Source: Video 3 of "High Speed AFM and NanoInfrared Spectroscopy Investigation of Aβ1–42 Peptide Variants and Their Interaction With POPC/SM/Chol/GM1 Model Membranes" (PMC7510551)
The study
The authors compare wild-type Aβ1–42 and two variants (L34T and the oligomer oG37C) in their assembly, secondary structure and interaction with artificial lipid membranes. There are no cells.

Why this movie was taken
It shows the wild-type peptide, freshly thawed (pre-fibrillar), injected into the fluid cell over a supported lipid membrane of POPC, sphingomyelin, cholesterol and GM1 on mica (final peptide about 1.5 µM). It is a single-panel high-speed atomic force microscopy height movie, tapping mode, in buffer at room temperature; there are no fluorescent markers, and in the colour scale brighter means higher. Areas containing a membrane/mica border were chosen when possible. The printed clock runs from 0 to 339 s; whether 0 s is exactly the injection is not stated. No scale bar is given. The bright strip at the right edge is not explained.

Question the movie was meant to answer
Does the membrane layer change after wild-type peptide is added, and if so how soon and where, and is peptide seen collecting on the membrane or the mica?

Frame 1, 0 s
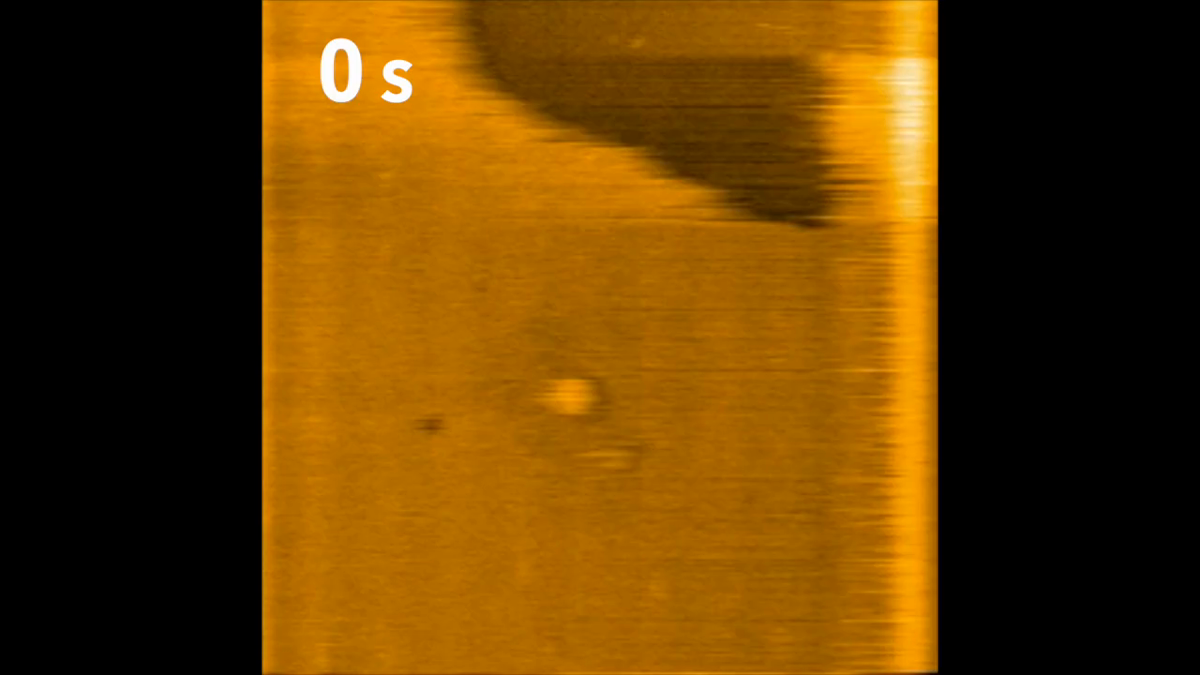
The system is an artificial cell-surface mimic: POPC, sphingomyelin, cholesterol and the ganglioside GM1, spread as a supported membrane on mica. A bilayer holds together because its lipids hide their tails from water while staying laterally mobile, so its free edge is a costly, strained place that tends to smooth itself. In other work, sphingomyelin and cholesterol pack into ordered domains. GM1 binds Aβ, but reports disagree on whether it speeds or slows aggregation (PMC12824409). On supported membranes containing GM1, Aβ oligomers attack edges in a detergent-like way while monomers do little (PMC10953358). The wild-type Aβ1–42 injected here is pre-fibrillar, probably monomers and small oligomers, and could adsorb, insert, aggregate or strip lipid away. The movie asks which of these, if any, becomes visible, with contrast coming from height alone.

At 0 s the membrane is largely intact. It forms a continuous, nearly flat sheet, ending at a smooth, curved border with a lower area that is most likely bare mica. No separate ordered domains stand out, though a small height step between them could be lost in the line-by-line levelling, which also shifts the sheet's apparent height beside the gap. One small mound, a fainter neighbour and a tiny pit interrupt the sheet; the mounds could be peptide aggregate, lipid or a contaminant. No fibrils are visible, and neither surface shows obvious peptide accumulation.

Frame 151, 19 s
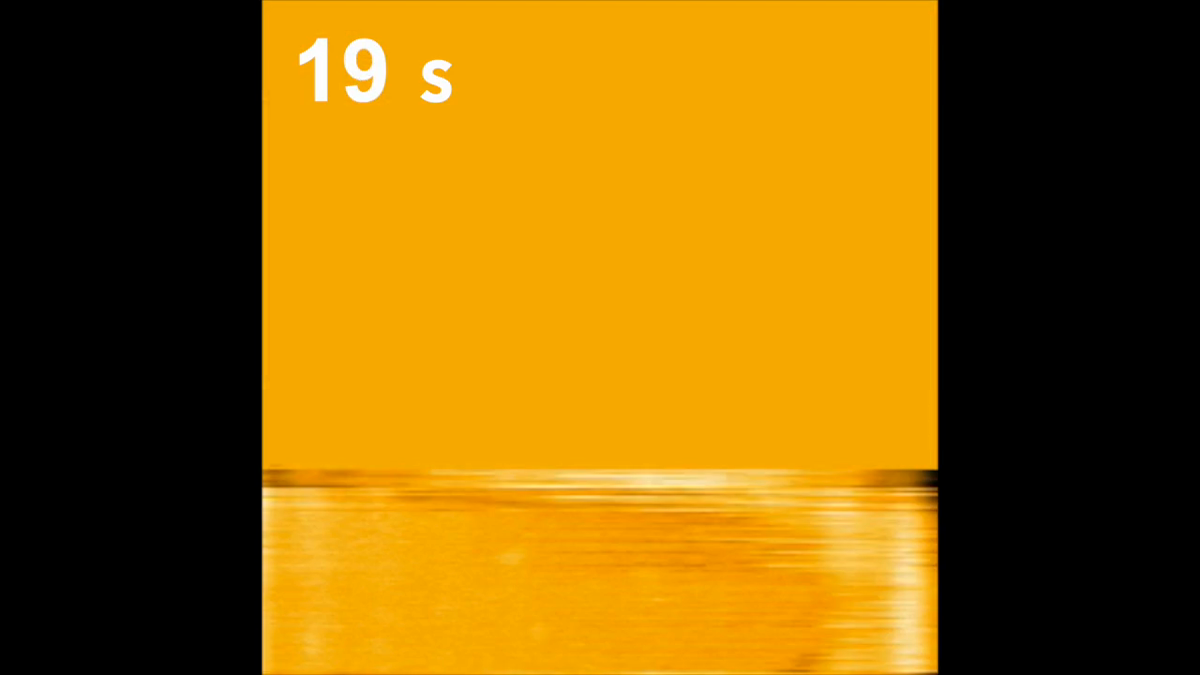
The membrane gives way in two phases: its border first creeps back, then a much larger piece opens. From 0 to 12 s the sheet slowly retreats along the diagonal border while the far corner of the gap rounds off, as expected if mobile lipids rearrange along a strained edge. By 15 s a new gap reaches from the old border to the mound, and only a faint remnant sits where the mound was. The straight lower limit is probably not a real edge: the scan seems to have caught the opening partway, at the mound.

Aβ may have weakened lipid packing or edge cohesion, but no peptide is seen collecting, so that is a guess. The tip catching the mound, or flow from injection, could also have torn the sheet.

At 19 s the scan is mostly blank, so it shows neither recovery nor loss; the recorded strip still looks like continuous membrane.

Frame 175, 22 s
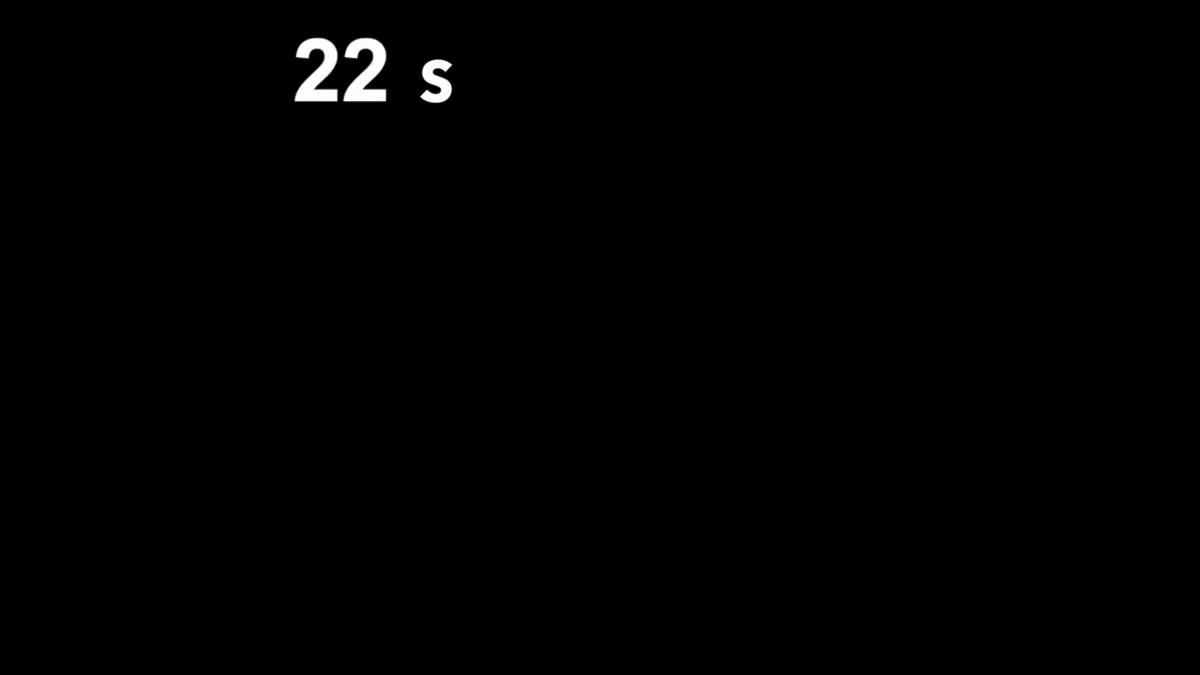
The membrane cannot be followed over this interval: the same partial scan is held unchanged to 21 s, and at 22 s there is no height record at all. This stillness does not mean that the lipids have stopped moving or that the sheet has vanished. Retreat, resealing or peptide binding could all be going on unseen, since a supported bilayer can rearrange within seconds.

The last recorded lines swing strongly in height across the whole width, so the tip was probably losing steady contact with the surface rather than crossing real membrane relief. The pause could be instrument trouble, a move to another area, or handling around the peptide injection. If it was the injection, the earlier opening would have come before the peptide arrived, which makes blaming Aβ for it less secure. When imaging returns, any difference in the sheet counts as a change only if the same area can be recognised.

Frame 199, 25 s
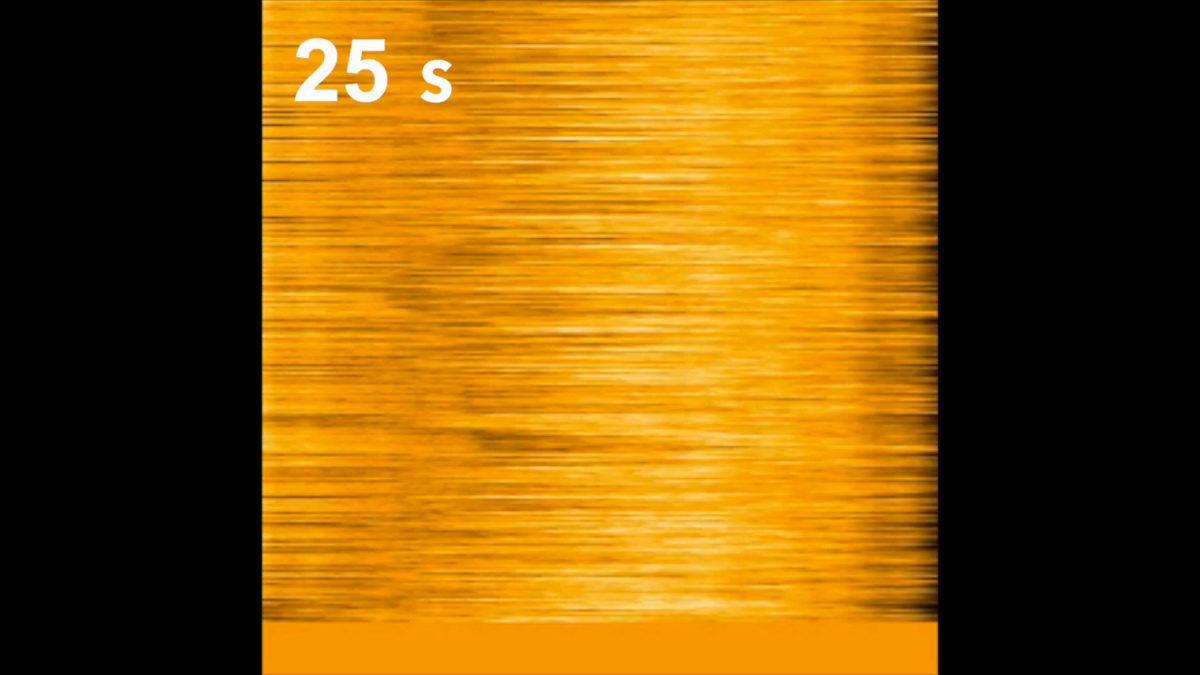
The membrane can only just be recognised at 25 s. Height recording returns after a blank from 22 to 24 s, and through the streaks a faint curved step bulges into the sheet near where the gap opened at 15 s. It is probably the near side of that gap, which suggests that the membrane there has stayed open rather than resealed during the break. The rest of the border, the far side of the gap and the mound cannot be read, so how far the opening has spread is unknown.

Most of the record is a stack of streaks that change from one scan line to the next, so the tip is not yet following the surface steadily. The streaks should not be read as Aβ fibrils, since they all run along the scan direction, nor the low band at one side as newly bared mica, since it hugs the scan limit. Peptide or loosened lipid dragged by the tip could also streak a scan, but such material would more likely leave patches of readable sheet between. Aβ could be binding by now, but nothing here shows it.

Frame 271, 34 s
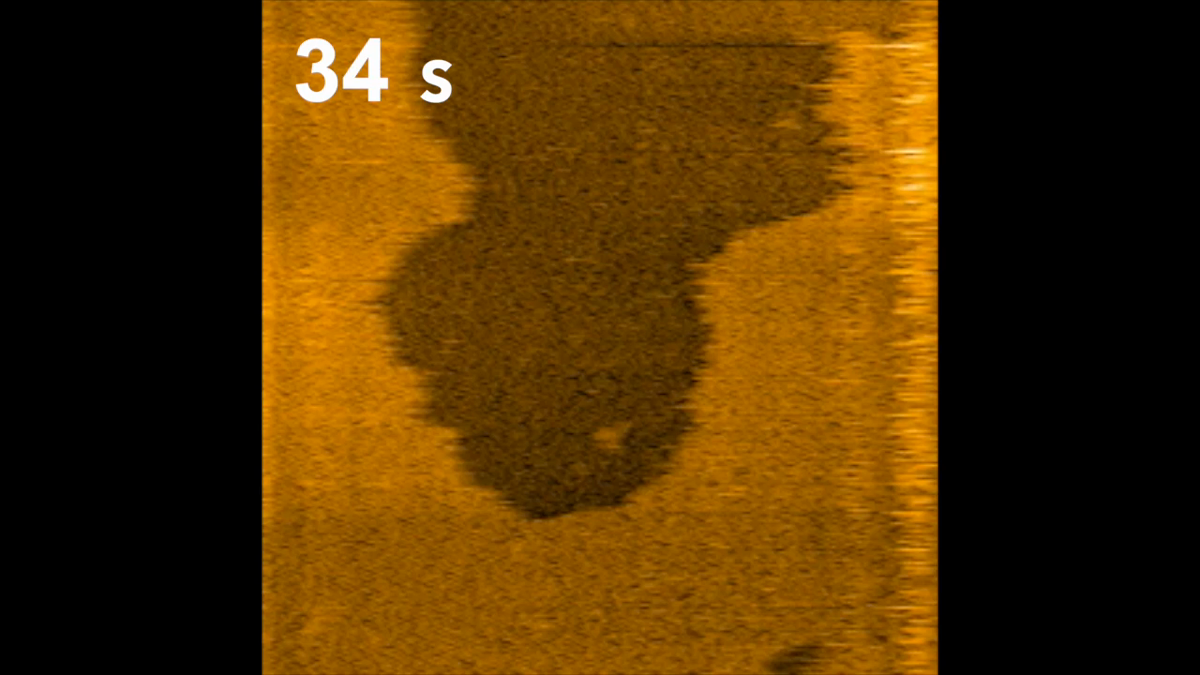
The membrane is still there, with a large gap held open inside an otherwise continuous sheet. A broad upper opening joins a rounded lobe, and the floor is probably bare mica. The lobe's near side is clear by 27 s and matches the 34 s outline closely, so most of the opening preceded the return of steady tracking, and at least this edge has since been nearly stationary. The deeper-looking floor at 34 s is probably height rescaling.

This is probably the gap first caught at 15 s, now seen with its curved end. Lipids pinned on mica, or drained edge tension, could stall retreat after a fast rupture. The scalloped edge suggests uneven loss or pinning.

Two small low islands lie in the gap. The lower one sits where the mound's fainter neighbour was, while nothing stands where the larger mound had been, so the mound itself has gone with the sheet or been swept off. The island could be leftover lipid or adsorbed peptide that stayed on the mica when the sheet above or around it left. The separate pit at the edge of view is not new, because it was already visible there before the opening. No fibrils or widespread peptide layer are visible, so Aβ's role remains unproven.

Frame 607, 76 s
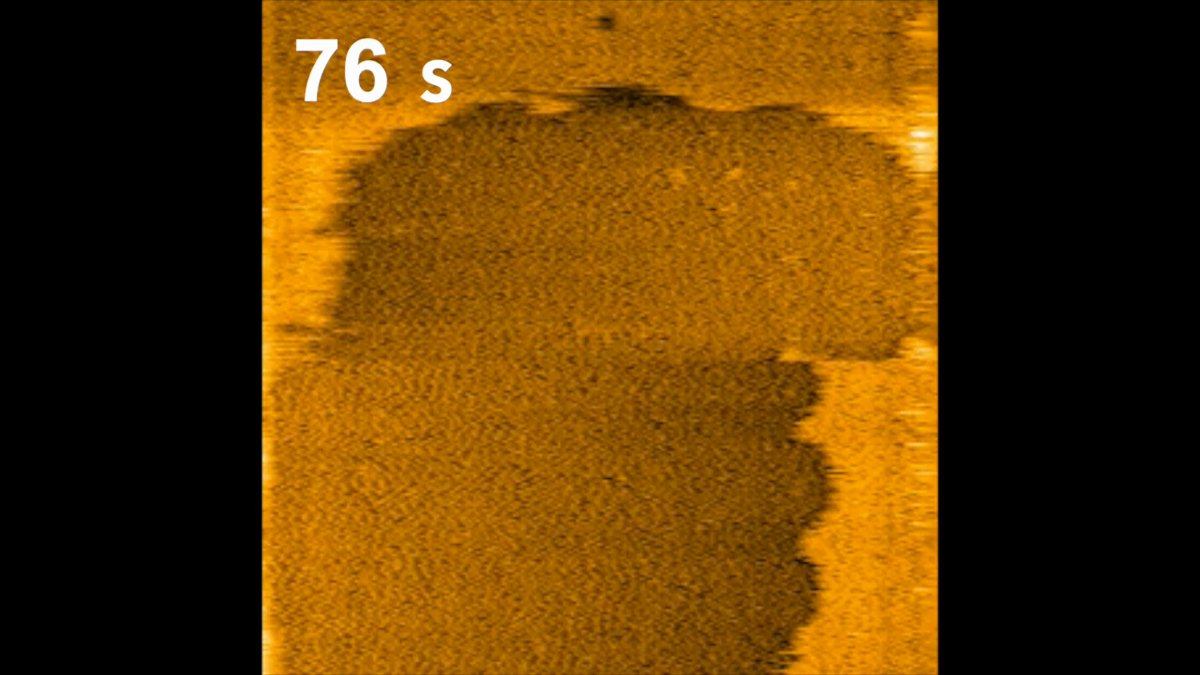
The membrane keeps retreating overall, but its edge moves both ways, so my suggestion at 34 s that the opening had stalled holds only for parts of its border. From 34 to about 50 s the sheet withdraws on one side of the lobe by roughly a sixth of the field width. At 43 s the opposite flank of the rounded end has instead pushed forward by about a tenth of the field, up to the small island; by 46 s it has drawn back and the island is exposed again in the same place. The lipids are therefore still mobile enough to flow back over bare mica within one scan, and net loss is not a one-way peeling. One scan shows this, but the advance is coherent over many scan lines.

Around 55 to 69 s the view shifts, bringing the gap's far end into sight, so that stretch is not newly opened. Once steady again, 69 to 76 s, the far edge recedes a little and the side sheet shrinks to the scan limit; the floor there looks raised only because levelling loses its membrane reference.

The opposite border hardly moves between 69 and 76 s but is scalloped, probably because lipids stay pinned at some points and peel away between them. Aβ at the edges, edge tension or tapping could each drive the loss. A few tiny spots on the exposed floor hold their places and could be peptide or leftover lipid; no fibrils or peptide layer appear.

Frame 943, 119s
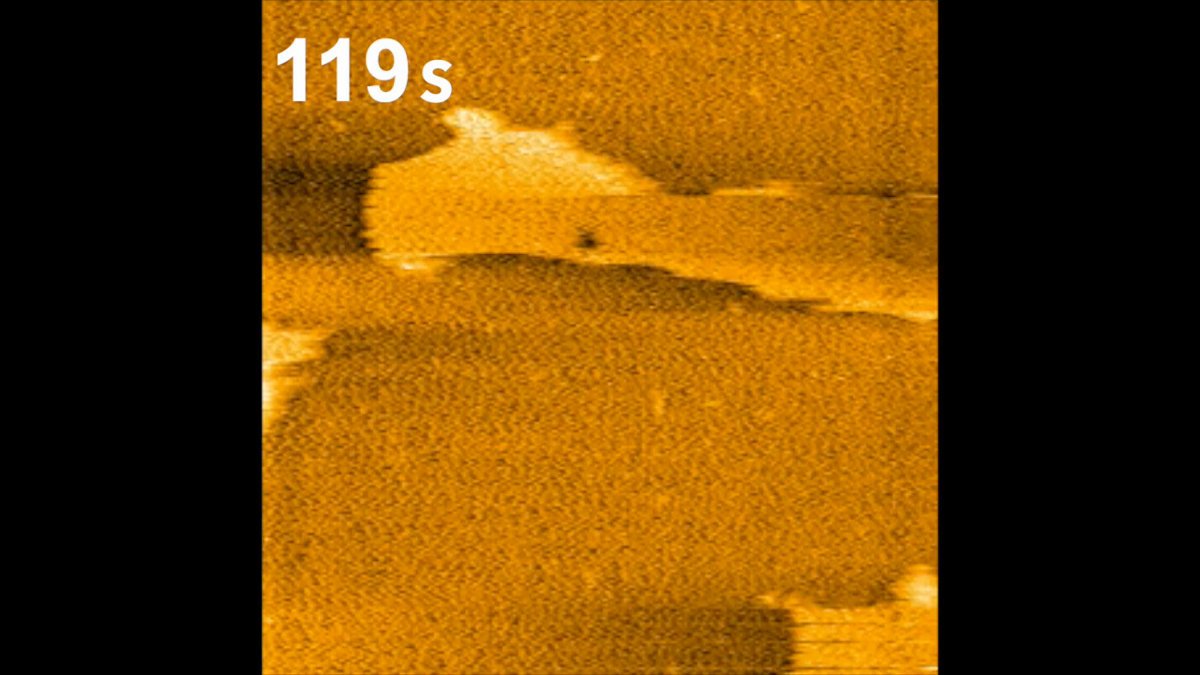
The membrane between two gaps is being eaten away from both sides until it breaks. From about 83 s the view shifts and brings the second gap in, so that gap is not newly opened. The small pit in the sheet serves as a landmark: by 91 s the first gap has come closer to it, and from 91 to 110 s the second gap thins the bridge on one side far more than drift explains. At 110 s only a thin, streaked neck is left there, and by 113 s it has snapped, leaving a tongue, joined gaps and a remnant at the scan limit that may continue out of view. The tongue's ragged point becomes a blunt, rounded end by 116 s, as expected when a fluid edge relaxes after a break. At the opposite end, the corner connecting the bridge to the surrounding sheet also goes between 110 and 116 s.

The slow thinning and quick break suggest that lipids withdraw along strained edges until a narrow neck fails. The pit barely widens, so loss occurs mainly at outer borders. Lipid probably leaves for solution or moves out of view.

The tongue's high-looking tip is probably a levelling effect. Sparse spots on the presumed mica keep their places but do not build up, and no fibrils appear. Aβ could be destabilising the edges, but tapping could too.

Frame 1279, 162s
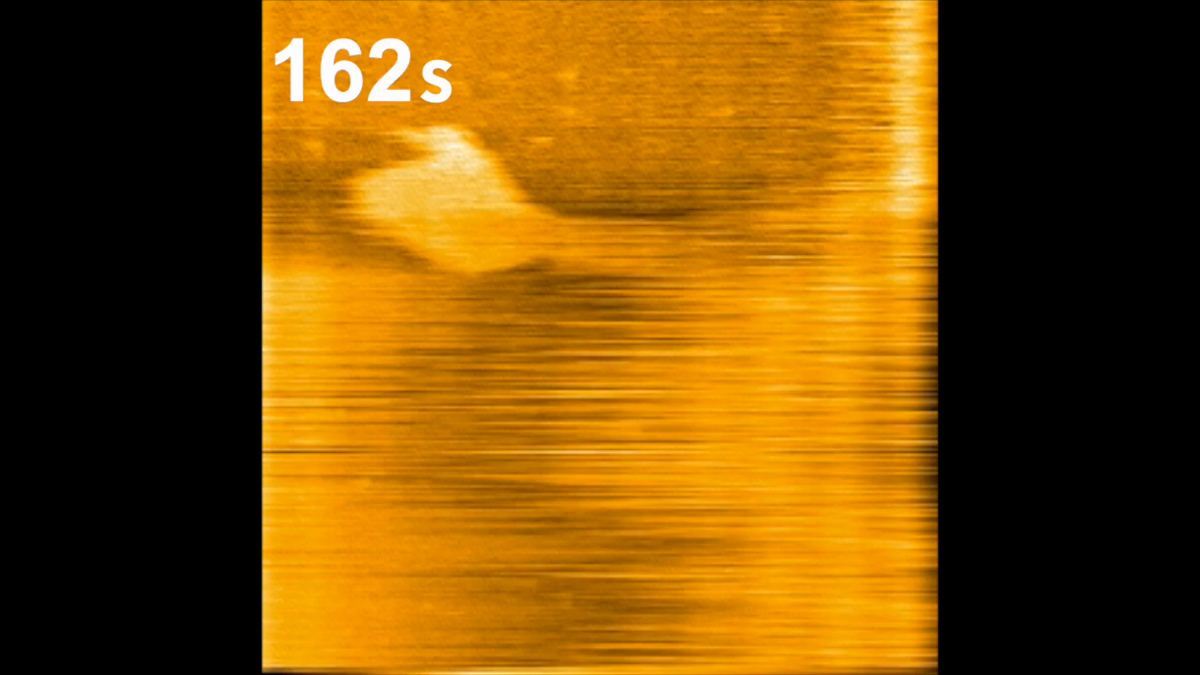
The membrane keeps losing lipid from its outer borders, and the tongue is reduced to a rounded head on a narrowing neck. By 122 s the retreating border has reached the old pit, which becomes a notch and is smoothed away by 131 s. The pit therefore joins the gap mainly because the edge arrives, as expected if mobile lipids shorten a strained border. The upper flank then recedes most, turning a long slope into a steep concave edge by about 144 s.

The sheet at the opposite corner withdraws sharply between 128 and 131 s but leaves a fragment behind, which stays put. This is probably lipid pinned to mica, perhaps with peptide. The remnant at the scan limit shrinks and leaves view, partly by drift.

More spots are visible on the exposed floor from 131 s, but background noise drops then, and the clearest of them stand where deposits already showed, so this need not mean Aβ is arriving. After 148 s streaking hides much of the neck and surrounding floor, so whether the neck still reaches the far side is unknown. No fibrils are resolved, and Aβ and tapping both remain possible causes.

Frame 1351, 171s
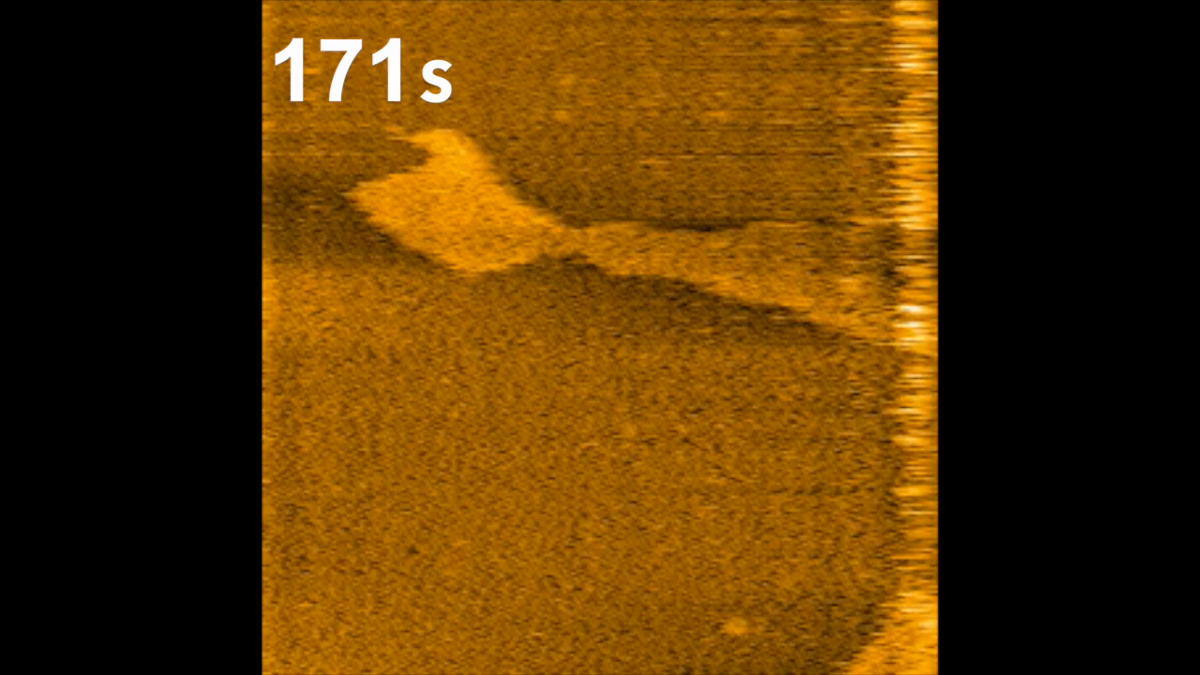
The membrane tongue is still attached: its narrow waist widens into a strip that reaches the far scan limit. This settles the question left open by the streaks at 162 s, and no new break or resealing needs to be invoked. The rounded head I described then was partly blur, because steadier tracking from 165 s shows a hooked lobe and angular corners.

From 165 to 171 s, neither head nor waist clearly changes beyond drift and line noise, so lipid loss here has slowed compared with the earlier retreat. Pointed corners are costly for a fluid edge, so lipids are probably pinned to mica there, or ordered sphingomyelin and cholesterol make the edge slow to relax.

The curved border at the opposite corner shows that membrane also survives across the gap. The discrete spot on the exposed floor beside it is the fragment left behind when that sheet withdrew around 131 s. It has held its place for about 40 s without visible growth, so it is probably pinned lipid, perhaps with peptide, rather than fresh peptide arriving. Fainter spots sink into the noise as it rises. No fibrils or peptide rim appear.

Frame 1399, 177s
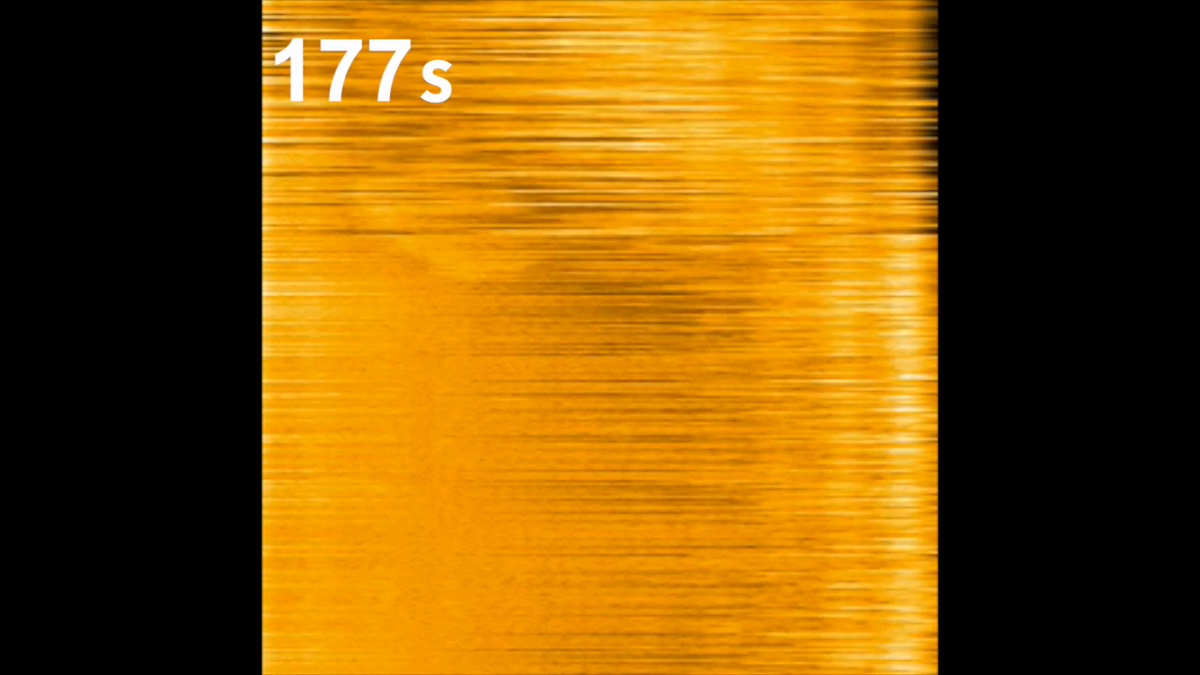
The membrane tongue stays in place while tracking worsens, so nothing here suggests a new rupture or resealing. The same scan is held from 171 to 173 s and a second from 174 to 176 s, giving only two readable states. In the second, the hooked lobe, narrow waist and opposite corner of membrane remain close to their earlier positions. The head's pointed corner looks blunter, which could mean that mobile lipids are relaxing a strained edge, but a poorly tracking tip could also round it.

The fragment left by the withdrawn sheet persists on the exposed floor without clear growth. The thin mark nearer the middle of the floor in the second scan is not a new arrival: it lies, allowing for drift, where a deposit stood at 135 to 150 s and again at 165 s, and its streaked shape comes from the tip. It is adsorbed material that has stayed bound, but its identity, Aβ or lipid, is unknown.

At 177 s the head's lower border is still faintly recognisable, so at least that part survives. The higher-looking field comes with strong line-to-line swings and is probably height rescaling, not a peptide layer.

